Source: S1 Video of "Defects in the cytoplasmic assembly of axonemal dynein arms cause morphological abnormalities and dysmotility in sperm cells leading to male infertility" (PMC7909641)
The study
The authors examine men with primary ciliary dyskinesia who carry mutations in genes for dynein axonemal assembly factors (DNAAF2, DNAAF4, DNAAF6, DNAAF7, CFAP300, LRRC6). They compare the patients' respiratory cilia and sperm flagella with those of healthy controls, using high-speed video, immunofluorescence and electron microscopy.

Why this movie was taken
It is the control for the videos of patients' respiratory cells. It shows human ciliated respiratory cells, with no patient mutation; the paper took such cells by nasal brush biopsy. It is a single greyscale transmitted-light view; no fluorescent marker is described. The methods give an inverted microscope with a high-speed camera, 40x or 63x magnification, 25°C; which magnification was used here is not stated. The file has 134 frames. Frame rate, playback speed and scale are not stated, and no clock or scale bar is visible.

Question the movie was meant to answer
What do the cilia of control respiratory cells do over time, as a reference for judging the cilia of patients' cells?

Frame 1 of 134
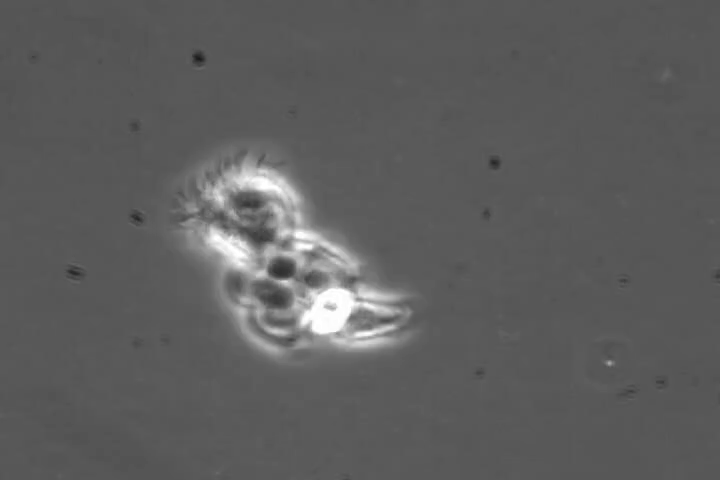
This is a small clump of human airway epithelium, freed from its sheet, with at least one multiciliated cell still carrying its apical brush of motile cilia. Each cilium is a membrane-covered axoneme, typically nine doublet microtubules around a central pair. Outer and inner dynein arms on the doublets hydrolyse ATP and slide neighbouring doublets; the links between doublets turn sliding into bending. In intact epithelium, a fast effective stroke and a curled recovery stroke, phased between neighbours, push mucus along. The arms are preassembled in the cytoplasm by factors such as DNAAF2 and DNAAF4, so a patient's cell may build cilia of near-normal appearance that lack motors. The test is therefore motion, and these cells set the reference.

Here the cilia fringe the rounded, free end of the clump, while the cell bodies behind it show no cilia and include dark, rounded structures, probably nuclei or vacuoles. One very bright body among them is probably a rounded-up, dying cell. The cilia lean at different angles, some upright and others bent over, as expected if they were caught at different stroke phases. A single frame cannot separate that from immotile, splayed cilia; the following frames must show whether they beat.

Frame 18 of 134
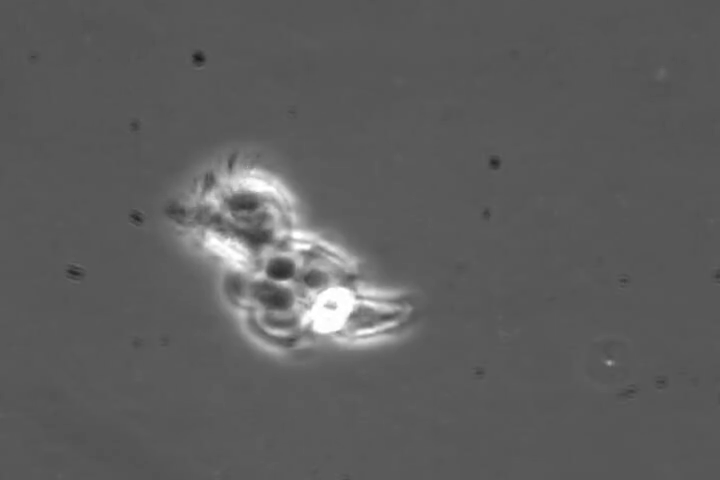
The cilia are motile, which settles the question left open at the first frame. Along the free edge of the ciliated cell they change angle and grouping repeatedly: the spread fringe becomes shorter and less distinct, gathers into dark tufts, opens again, and is now drawn into a few leaning bundles. The cell bodies beside them keep their shape while the cilia rearrange from one frame to the next, so movement of the whole clump or passive flow does not explain this. The axonemes are bending themselves, which implies that working dynein arms were assembled and are using ATP.

The tufts suggest that neighbouring cilia share a similar stroke phase, probably through hydrodynamic coupling, while groups farther along the edge are at other phases. A travelling metachronal wave cannot be traced here, and effective and recovery strokes cannot be separated, nor a frequency in hertz given without the frame rate. The whole clump has also turned by about 2°, which swings the ciliated end in the direction that runs along the fringe from its smooth shoulder toward its outer end. The turn is compatible with beating cilia pushing on the fluid, but flow could do it too.

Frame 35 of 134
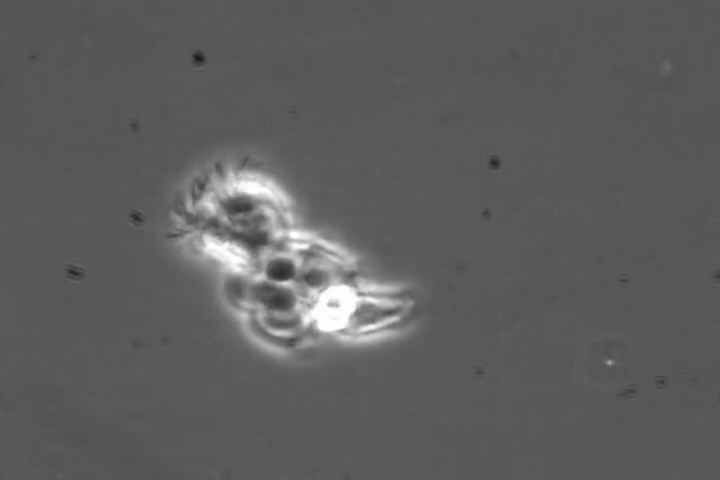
The cilia keep beating along the whole visible fringe, so the motility seen earlier is sustained. Dense tufts at the far end of the ciliated edge condense, fade and loosen, and by now much of the fringe has opened into short, separately visible cilia pointing in different directions. No stretch holds one posture throughout, as a patch of immotile cilia would. Repeated bending and return implies that dynein activity keeps switching between opposing sets of doublets, with ATP still supplied. The uneven grouping again suggests only local phase sharing, although changing focus could also blur some cilia.

The clump goes on turning the same way, by about 3° more, fastest around frames 27–33. The ciliated end swings outward and the bright body at the other end moves the opposite way, as expected of one stiff body pivoting in between. Net thrust from the cilia on an attached clump would do this, although a fluid current is not excluded.

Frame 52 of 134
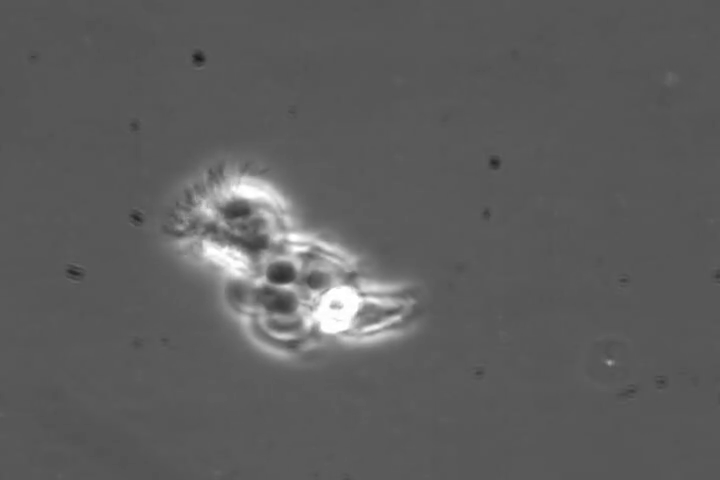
The cilia carry their tips through another gather-and-release sequence. Separate cilia along the upper, outer edge of the ciliated cell draw into a compact tuft midway through the interval, the tuft opens again, and by the end they form a comb of short, similarly leaning cilia. Similar postures return, as expected if each axoneme's dyneins repeatedly reverse its bend. At the outer end, cilia around frames 47–49 are curved along their shafts into a cup-shaped cluster, so the bend forms within the axoneme and is more than a tilt at the base. The comb suggests that neighbours are close in phase, while the cilia at the fringe's other end are still clumped differently.

Two body movements now separate. The clump turns about 2° farther in the same direction. It also sways back and forth in step with a faint particle far away, which moves almost four times as far. The swaying fluid therefore carries both, and this clump's cilia are an unlikely source because their flow should weaken with distance. Neither movement would explain the much larger local rearrangements of the cilia.

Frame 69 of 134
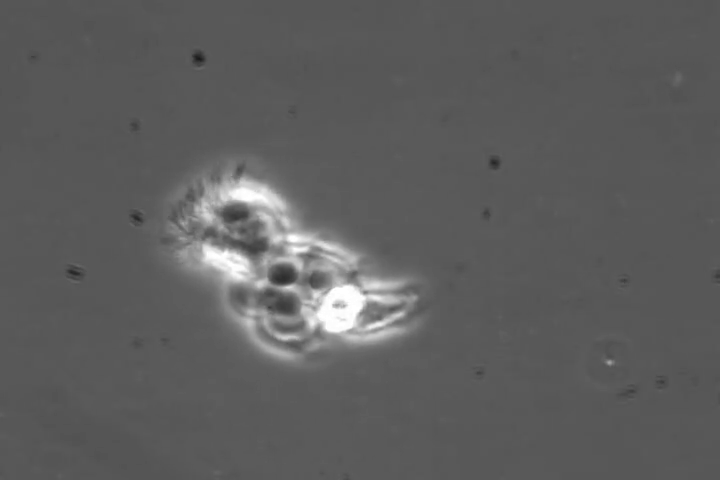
The cilia keep beating, and groups along the fringe keep changing posture separately. The comb breaks up into dark tufts, the cilia at the outer end reach outward, then the upper, outer stretch separates into several short bundles. By now one compact, nearly upright bundle stands near the smooth shoulder of the ciliated cell, while finer cilia fan out at the outer end. A similar bundle stood at the shoulder about 11 frames earlier, and the compact tuft of the upper, outer stretch at frames 64–66 comes about 22 frames after the last such tuft there. Postures thus return at fairly regular intervals, as expected of cyclic dynein switching, though the shoulder's interval is about half as long. Different arrangements at the same moment fit local rather than fringe-wide phase sharing, although cilia overlapping in depth could form some tufts.

The clump sways toward its ciliated side and back, in time with the distant particle but less far, so this sway belongs to the fluid. The turn is different: it adds about 2.5° in the same direction as before, so shared sway alone does not account for it, and ciliary thrust remains possible.

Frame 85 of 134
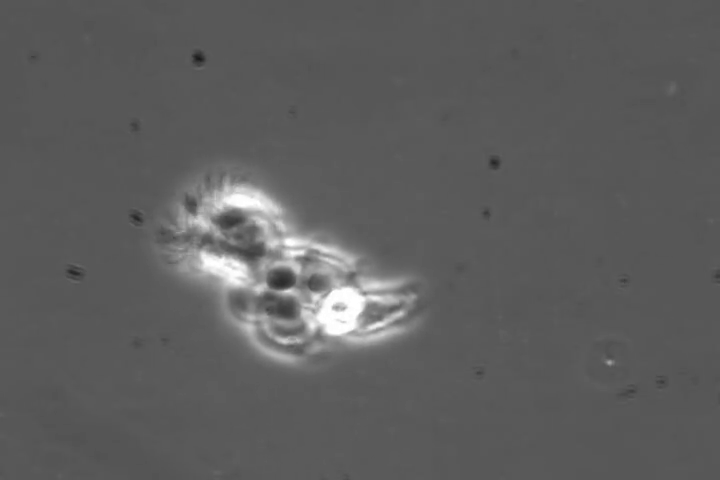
The cilia are still beating, and the outer end of the fringe again shows curvature along the ciliary shafts, more clearly than before. Its fan of cilia curves inward into a hooked cluster about midway through the interval, stays partly curved, then opens outward again. A bend within the shaft fits dynein-driven sliding that differs along the axoneme and is resisted by its links. It resembles a recovery-stroke posture, but I cannot follow one cilium through a full stroke, and overlap in depth could exaggerate the hook.

Along the smooth shoulder, cilia alternate between upright bundles and a fine comb, ending as a comb beside one compact tuft. The neighbouring stretches therefore still follow different sequences, in keeping with local phase sharing.

The clump turns a further 2° or so in the same direction while the whole of it is displaced the way the distant particle moves. The two add at the ciliated end and partly cancel at the bright body, which is why the bright body hardly moves; it need not be the point of attachment.

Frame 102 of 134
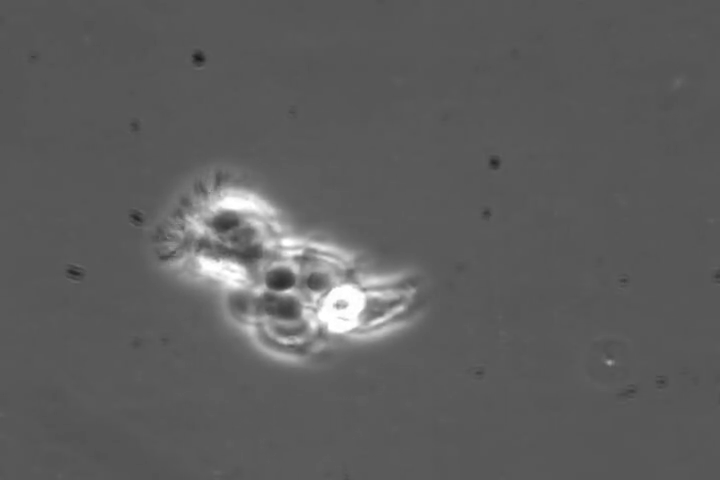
The cilia of this control cell are still beating, and along the smooth shoulder they pass through another gather-and-release sequence. Their fine comb draws into a dark, upright bundle, loosens into a comb again, then regathers into a similar bundle, as expected if dynein activity keeps switching sides. By the end, several short bundles with gaps between them line the fringe. The spacing suggests that phase alternates along the cell, as in a metachronal wave, but I cannot follow a crest from one group to the next, and bundles may partly be cilia overlapping in depth. The outer fan bends into a hooked cluster, opens, and curves inward again, so the earlier curvature recurs.

The clump adds about 3° to its turn. The ciliated end and the bright body move in opposite directions while the middle hardly moves, so the pivot lies in the non-ciliated middle of the clump, near its smaller dark rounded structure, where it is probably attached. The turn comes in pulses roughly 10–11 frames apart, close to the rhythm of the shoulder cilia, whereas the distant particle sways about every 8 frames. That favours ciliary thrust as the cause of the turn over the shared fluid sway.

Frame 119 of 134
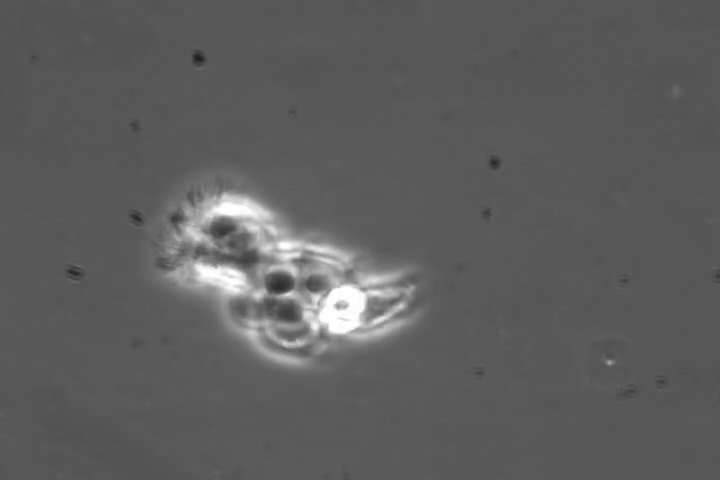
The cilia of this control cell keep beating along the whole fringe, and neighbouring stretches again run through different sequences. Along the smooth shoulder, the gapped bundles loosen into finer cilia, become a row of short tufts midway through the interval, thin again, and finally regather into a few bundles. The outer cilia first uncurl and spread outward, then gather into a compact, inward-bent cluster. Between the two stretches a dark tuft forms by about frame 107, is densest around frames 109–113, draws out, and is compact again at the end, having edged toward the outer end. Its cilia are probably sweeping that way together; I cannot follow the tuft on into the neighbouring group, as a metachronal crest would go. Reopening after each gathering again fits dyneins switching sides, with ATP still available, and there is no visible sign of slowing.

The clump turns almost 3° more in the same direction, again in pulses, while the shared fluid sway displaces all of it a little the way the distant particle moves. The sway hides the bright body's part of the turn, so the smaller shift there does not mark a pivot.

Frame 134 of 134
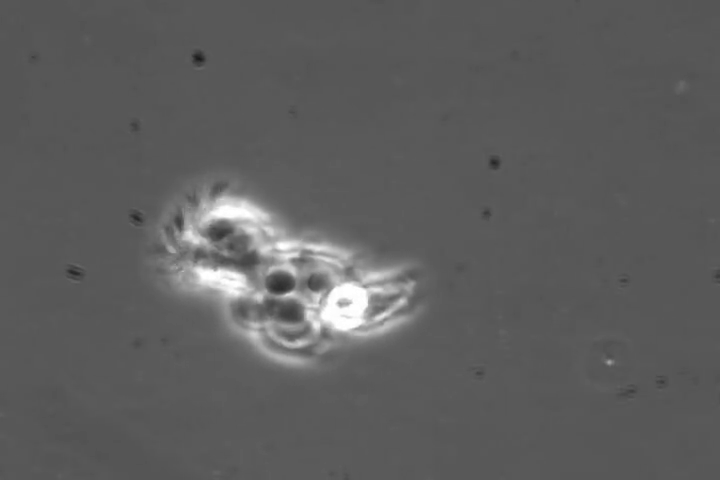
The cilia of this control cell are still beating in the last frame. Those at the outer end bend into a hooked cluster, reach straight outward, thin, and then spread into several bundles. Over the last few frames the fringe becomes a row of dark, spaced bundles, some with curved shafts, and the lowest stretch loses distinct cilia, probably because they folded over the cell or left focus. The shoulder follows its own sequence, from fine comb to dense tufts. Regular spacing again fits phase-shifted beating, though no crest can be followed.

The clump adds about 2.4°, bringing its turn to about 20° since the first frame. Its two ends move in opposite directions about a nearly still middle, which again places the pivot in the non-ciliated part. The turn has never lastingly reversed while the fluid sway went back and forth, so a steady ciliary push is its likelier source.

As a reference, control cilia bend and reopen along the whole visible fringe throughout, implying functional dynein arms and available ATP. Beat frequency in hertz, stroke direction and normal arm composition cannot be judged from this movie alone.

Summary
Motile cilia on this control airway cell work by dynein arms that use ATP to slide axonemal doublets. Links within the axoneme convert sliding into bending, and alternating activity on opposite sides reverses the bend. At frame 1 the cilia stood at mixed angles; by frame 18 their changing postures showed that they beat. Through frames 35–134 they repeatedly fanned out, bundled and reopened, with curved shafts recurring from about frame 47. Neighbouring stretches followed different sequences, suggesting local phase sharing. Postures recurred about every 10–12 frames at the smooth shoulder; the outer half mixed a cycle of about 22–24 frames with a weaker one near 11. These intervals did not lengthen, so there was no slowing.

The clump moved in two ways. It turned steadily by about 20° between frames 1 and 134, almost as a rigid body, about a point near its smaller dark rounded structure, in the non-ciliated part. It also swayed about every 8 frames, in step with a distant particle that moved almost four times as far. The sway belongs to the fluid. The turn came in pulses about 10–11 frames apart, matching the cilia, so ciliary thrust is its likelier cause.

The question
Control cilia bend and reopen repeatedly along the visible fringe throughout, in locally coordinated groups, so the reference is active motility rather than stillness. The movie answers this clearly for motility: compare splayed cilia at frame 1, separate leaning cilia at 35, a compact bundle at 69, spaced tufts with a hooked outer cluster at 102, and curved bundles at 134. It answers only partly for beat quality. Recurrence can be counted in frames but not converted to hertz, and neighbours sweeping through one place twice per beat could halve the apparent cycle. Amplitude in micrometres, full stroke shape and metachronal direction need scale and single-cilium tracking. One clump cannot show normal variation, nor does motility prove normal dynein-arm composition. The lowest stretch is unclear at frame 134.

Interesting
1. The clump turns one way in pulses that share the cilia's rhythm (frames 1–134). Cilia with an asymmetric stroke could exert net torque about an attached point; in simulations, bodies driven by beating cilia usually spin (PMC8187229). I am confident of the turn and moderately confident of its ciliary cause, because the match in rhythm is only modestly better than chance alignment. If so, the net push on the fluid should run along the fringe toward the shoulder. Tracer beads would map the flow; stopping the beat reversibly, for example by cooling, should stop a cilia-driven turn.

2. Bundles are separated by fairly regular gaps (frames 102 and 134). This could be a metachronal wave carried by hydrodynamic coupling, or overlap and tip adhesion. Confidence is low to moderate: single tufts sweep a short way along the fringe, but no crest demonstrably passes on to the next group. Higher frame rate and magnification would show whether crests travel; raising viscosity would test coupling.

3. Outer cilia hook repeatedly while the shoulder forms combs or upright bundles (frames 47–134), and the outer half adds a rhythm about twice as long as the shoulder's. Stroke shape, beat plane or rate could vary across one apical surface, or the cilia may simply be seen from different sides. Confidence is low. Three-dimensional tracking, then electron microscopy of basal-foot orientation, would distinguish these.

